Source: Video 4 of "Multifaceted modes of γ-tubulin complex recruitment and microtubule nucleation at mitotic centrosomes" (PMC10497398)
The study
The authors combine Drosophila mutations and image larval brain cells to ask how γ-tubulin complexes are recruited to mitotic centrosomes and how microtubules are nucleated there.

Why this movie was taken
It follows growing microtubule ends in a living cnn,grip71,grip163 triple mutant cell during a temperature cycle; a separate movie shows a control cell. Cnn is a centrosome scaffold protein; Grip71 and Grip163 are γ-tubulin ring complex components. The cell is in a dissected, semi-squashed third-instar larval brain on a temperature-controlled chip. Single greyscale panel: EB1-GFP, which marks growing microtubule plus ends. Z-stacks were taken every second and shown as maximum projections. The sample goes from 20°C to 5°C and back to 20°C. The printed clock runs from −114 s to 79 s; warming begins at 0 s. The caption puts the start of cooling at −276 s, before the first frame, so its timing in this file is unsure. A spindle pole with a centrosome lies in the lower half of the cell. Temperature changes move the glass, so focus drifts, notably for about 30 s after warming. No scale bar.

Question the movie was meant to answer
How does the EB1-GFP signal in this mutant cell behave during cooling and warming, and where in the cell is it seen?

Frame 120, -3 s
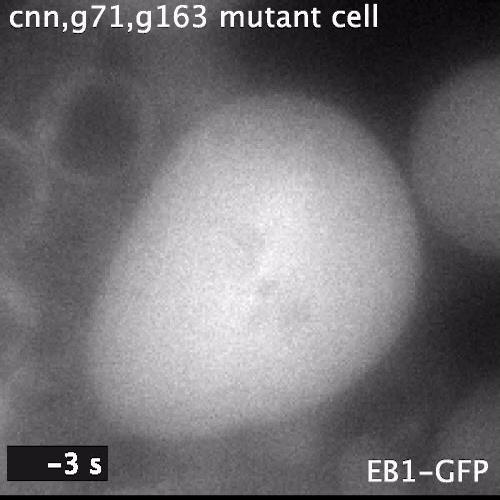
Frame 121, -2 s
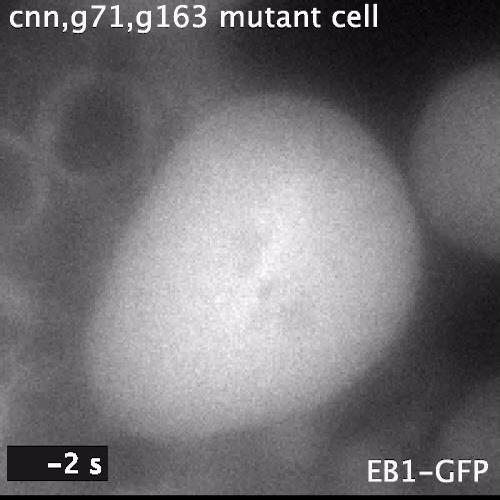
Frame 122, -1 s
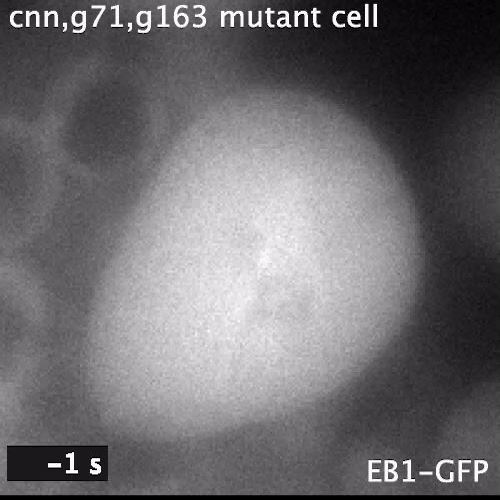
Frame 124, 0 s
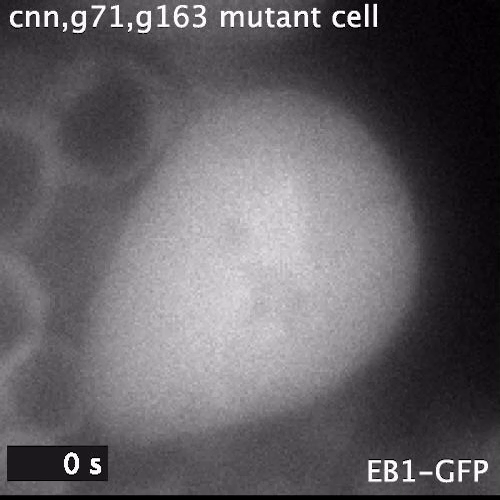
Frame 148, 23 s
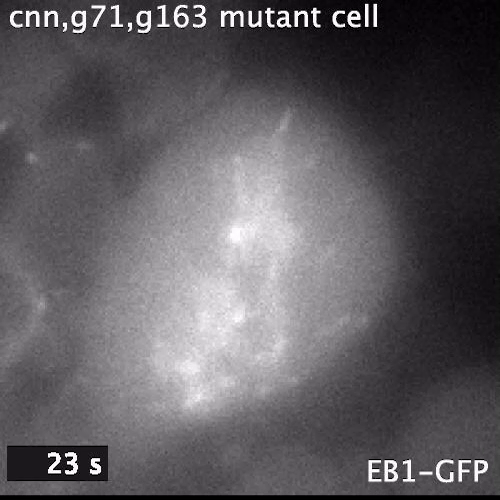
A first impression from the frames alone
Growth restarts at several separate sites within about a second of warming, without Cnn, Grip71 or Grip163. Frames: at 0 s EB1 is diffuse. At 1 s faint foci stand out at the known pole, near the far end and beside the pockets. By 7 s the chromosome-side focus dominates, and by 13 s the pole carries a bright V. Known: building a microtubule from nothing usually has a lag, which templates or surviving stubs shorten. Inference: nucleation-ready sites or short stubs probably survive the cold at both centrosome and spindle. Chromosome-side growth may be relatively favoured when centrosomal recruitment is crippled. Caveat: focus jumps at 0 s and again at 4-8 s, so the ranking of sites is insecure.

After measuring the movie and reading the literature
Microtubule growth restarts at several sites together
In one chilled fly brain cell lacking three proteins that help recruit or build microtubule starters, growing microtubule ends reappeared within about two seconds of rewarming at both ends of the spindle and beside probable chromosomes, a multi-site restart that the paper itself already describes.

What cannot be tested here comes first: with no tubulin, DNA or centriole label and one mutant EB1 cell, the movie cannot tell nucleation-ready sites from short surviving microtubules.

What is seen is sound. Chilling stops microtubule growth; on rewarming this cell (1 of 1) restarts it at more than one place within about two seconds. At 0 s no focus exceeds 5 SD of noise. At 1 s there are foci at the far end (z=10.0), the rim of a dark pocket, probably a chromosome (7.6), and the lower pole (5.7). At 2 s pocket-side foci are strongest. The same detector fires in 16 of 71 cold frames, so the pole at 1 s is marginal alone; its rise from 2 to 10, 14 and 15 grey levels over 0-3 s makes it credible. The reader's focus worry is mostly answered: the large jumps precede the foci, and frames 124-127 lie nearly in one plane. Site ranking and exact lag remain insecure; the plane moves from -1 s and the pole leaves focus at 4-7 s.

The multi-site restart is not shown to be peculiar to the mutant. The control cell (1 of 1) at 1 s shows two bright centrosomes and two foci between them, although its plane changes completely there. Neighbouring cells in the mutant movie restart at 1-2 s. The centrosome looks less dominant in the mutant, from one cell per genotype.

On stubs, evidence is mixed. Averaged cold frames show a straight EB1 streak along the spindle axis through to -1 s, at odds with the caption's "disappear fully". It is faint, 4-8% of local intensity, vanishes after the focus jump and does not visibly reach the lower pole. Left-pocket and far-end foci could lie on it, but the overlap depends on alignment and 20% of the region would pass by chance. Right-pocket foci lie at least 33 px away under every alignment tried, so it did not visibly seed them.

The paper already states the main point in its text, Video 4 caption and Fig. 3J, and attributes visible chromatin growth to weak centrosomes. Figs S2 and 4 treat incomplete depolymerisation and cold resistance at centrosomes. Earlier embryo work showed EB1 regrowth from centrosomes and chromatin after cold, and faster chromatin nucleation when centrosomal microtubules fall; S2 cells regrow microtubules at kinetochores. The finding is real and ordinary. Left as new are second-by-second site measurements and a faint streak needing a tubulin marker and locked focus.

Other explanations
1. Appearance is a refocus artefact: about 5%. For: jumps at 122 and 124, and drift at 128-132. Against: 124-127 nearly one plane. Focus distorting the ranking of sites: about 50%.
2. All early foci regrow from cold survivors: about 25%. For: axial streak; slightly raised far end at 0 s. Against: right-pocket foci off the streak; Fig. S2 and its legend report rapid regrowth even where centrosomal signal reached cytosolic level.
3. Mutant-specific chromosome-first order: about 20%. For: chromosome side exceeds poles at 2-3 s here, poles exceed it in the control. Against: n=1 each; the far end is brightest at 1 s and pole matches left pocket at 1 s; the control plane changes.
4. The streak is cytoplasm between chromosomes, not microtubules: about 25%. For: lies between dark pockets, contrast only 4-8% of local intensity, absent at frame 124 (3.1 against 19.8 at 122-123) after the focus jump, and not visible to the lower pole (at most 2.8). Against: brighter than both flanks and extends as a line beyond the pockets.

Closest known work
Nearest: PMC10497398 (source, opened): same cell, same multi-site conclusion; left over is only second-by-second site measurement and the axial streak.
PMC3898610 (opened, passages): live cold treatment of Drosophila embryos with EB1-GFP; regrowth at centrosomes and chromatin; fewer centrosomal microtubules (DSpd-2/Cnn disrupted) raise chromatin nucleation rate. Differs in cell type and genotype.
PMC9323100 (opened, passages): S2 cells, kinetochore-driven regrowth after colcemid or cold (cold cells scored fixed at 30 s); cites roles of gamma-tubulin and Msps. Differs in cells, genes and time scale.
PMC4042853 (abstract only): kinetochore/chromatin nucleation in spermatocytes requiring gamma-tubulin and augmin.

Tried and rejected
- Plane-matching 125 to late-cold frames: failed (best r=0.56).
- Lag per site: rejected; 1-s sampling, repeated frames, uncertain warming onset.
- Jupiter-mCherry for first seconds: 6-s sampling.
- Streak-focus overlap as proof of seeding: rejected; shift-dependent, 20% chance level.
- Streak as mutant-specific: rejected. In V3 (cold frames 19-31) peak contrast is 4.0% against 4.4-7.7% in V4, but the V3 reference box itself gave 7.3%, V3 is dimmer and its cold far shorter.
- Single-frame 5-SD detection as proof for the pole: rejected after 16 of 71 cold frames also fired.

